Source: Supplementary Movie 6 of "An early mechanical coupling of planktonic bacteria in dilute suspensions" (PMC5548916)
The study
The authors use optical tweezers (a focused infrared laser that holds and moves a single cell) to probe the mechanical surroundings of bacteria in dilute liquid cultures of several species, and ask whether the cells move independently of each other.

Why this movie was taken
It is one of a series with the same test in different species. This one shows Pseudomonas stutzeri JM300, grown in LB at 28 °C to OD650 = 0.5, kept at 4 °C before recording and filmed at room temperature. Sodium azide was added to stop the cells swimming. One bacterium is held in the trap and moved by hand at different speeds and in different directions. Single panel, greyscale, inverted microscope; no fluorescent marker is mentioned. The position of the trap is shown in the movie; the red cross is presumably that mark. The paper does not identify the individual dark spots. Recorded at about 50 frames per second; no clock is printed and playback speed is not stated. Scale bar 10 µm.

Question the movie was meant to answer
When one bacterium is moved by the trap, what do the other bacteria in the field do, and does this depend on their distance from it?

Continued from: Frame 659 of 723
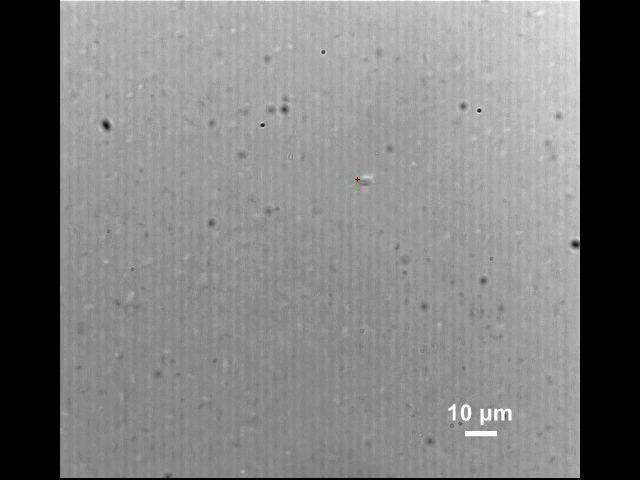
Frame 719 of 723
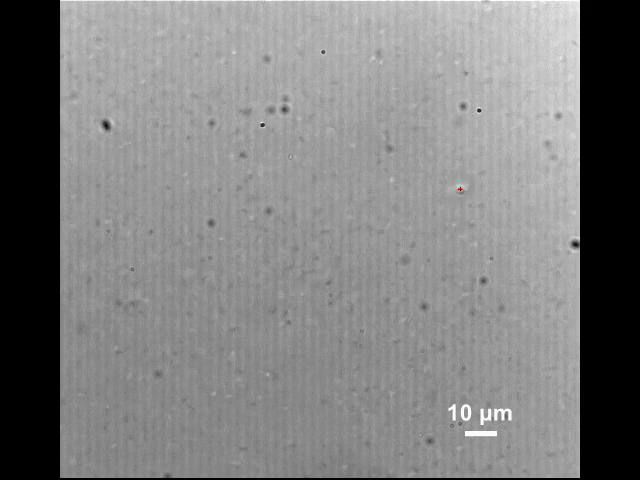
The trapped bacterium makes a last reversal, and its neighbours follow both ways. The held cell travels another 15 µm, slowing until it sits under the mark at frame 679, then is pulled back about 44 µm and ends there again at 719. Its lag peaks near 5 µm at frame 689, then falls, so it tracks how the mark is moved rather than a tightening tether.

One speck about 25 µm away moves about 4.5 µm with the cell, then turns and returns nearly 5 µm. Of the 15 specks within about 45 µm that can be traced across this turn, 10 clearly go both ways with the cell and none goes against it. Typical shares are about 22% of the cell's travel within 20 µm, 13% at 20–30 µm, 8% at 30–42 µm and 5% at 42–60 µm; plain flow round a cell of this size should give about a third of that, and steady drift would not reverse. A soft, probably polymer-like medium, or a held cell dragging a bulkier load than itself, would fit. At the pause under the mark the neighbours hold still without recoil.

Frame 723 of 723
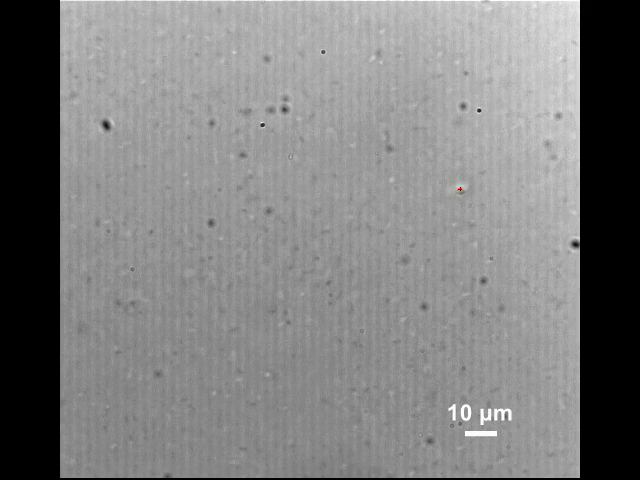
The trapped bacterium rests under the mark as the movie ends. Frames 719 to 723 repeat one recorded image, so nothing in the suspension could have moved, and the slight changes in faint specks are compression. Recoil after this last pull is therefore untested. At earlier pauses the neighbours stopped with the cell and did not spring back, but the trap was still holding it, so an elastic medium would have had little reason to relax.

Overall, neighbours throughout the field followed and reversed with the held cell, on lengthwise and sideways strokes alike. Their share of its travel fell from about a sixth at 12–20 µm to a tenth at 20–30 µm, a twentieth at about 50 µm and near one hundredth beyond 80 µm. That is about three times what plain flow round a single micrometre-sized cell should give over most of this range. Long-range coupling is therefore well supported. Whether a secreted polymer network carries it, or a held cell burdened with attached material or other cells stirs the fluid more strongly, cannot be told here, and nothing identifies the material.

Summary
Azide should starve the flagellar motors of Pseudomonas stutzeri, and at rest the traceable cells only jostle, by about 0.3 µm per image, with no swimming or common drift. Times assume 50 frames per second; each image is held for five frames, and some time is probably missing at frames 585–589 and 619–625, so speeds are approximate. The trap mark appears at about 1.4 s (frame 69), and a probable bacterium is clear beneath it from about 1.9 s. From about 2.2 s it is swept back and forth over tens of micrometres, shaken in short strokes at about 9.5–10.9 s, then pulled sideways from about 11.2 s until 14.4 s. It never escapes. Its lag behind the mark appears with motion and almost vanishes at rest, so no tightening tether is visible. The fixed dark spots recur in a sister movie of another species and are dirt in the optics, not cells. The free specks move with the held cell, reverse with it on every stroke, and turn sideways when it does; the nearest move most.

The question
Answered for the motion, not for its cause. Most traceable neighbours follow the held cell, and the response depends on distance. On average they move about 17% of its travel at 12–20 µm, 11% at 20–30 µm, 7% at 30–42 µm, 4–5% at 42–60 µm, 2% at 60–80 µm and about 1% beyond. Specks in line with the pull move roughly twice as much as those beside it. No such motion appears while the trap is still. Of 19 specks within 45 µm traced across the turn near frame 442, 17 went both ways with the cell. The response comes mostly within the same image, differs little between slow and fast steps, and shows no recoil at pauses. Individual specks vary, partly through angle, depth and thermal motion.

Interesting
First, the neighbours move about three times as far as flow round a sphere of 0.7 µm radius in open water should carry them, over 12–60 µm. The pattern, fading roughly inversely with distance and twice as strong in line, is what plain fluid would give if the dragged object were about 2 µm in radius; a soft gel would look similar. The cell may therefore drag a polymer coat or companion cells, or sit in a network. Another P. stutzeri strain makes exopolysaccharide for its biofilms (PMC9141998), but nothing here shows the material. Confidence in the coupling is high, in a network low to moderate. Dragging a bare bead of known size in cell-free medium, in killed cells and after DNase or polysaccharide-degrading enzymes would separate these.

Second, nearby cells ahead were pushed onward and not only towed (frames 446–469). A thread cannot push, whereas fluid or a matrix can. Confidence is moderate; tracer beads around the held cell would map the displaced medium.

Third, neighbours followed proportionally more while the cell crept slowly to a turn (frames 355–385), and at some pauses they drifted on by 0.1–0.2 µm. Viscoelastic material giving way could do this, but so could local drift. Confidence is low. Oscillating the cell at set frequencies, and releasing it to look for recoil, would test elasticity.

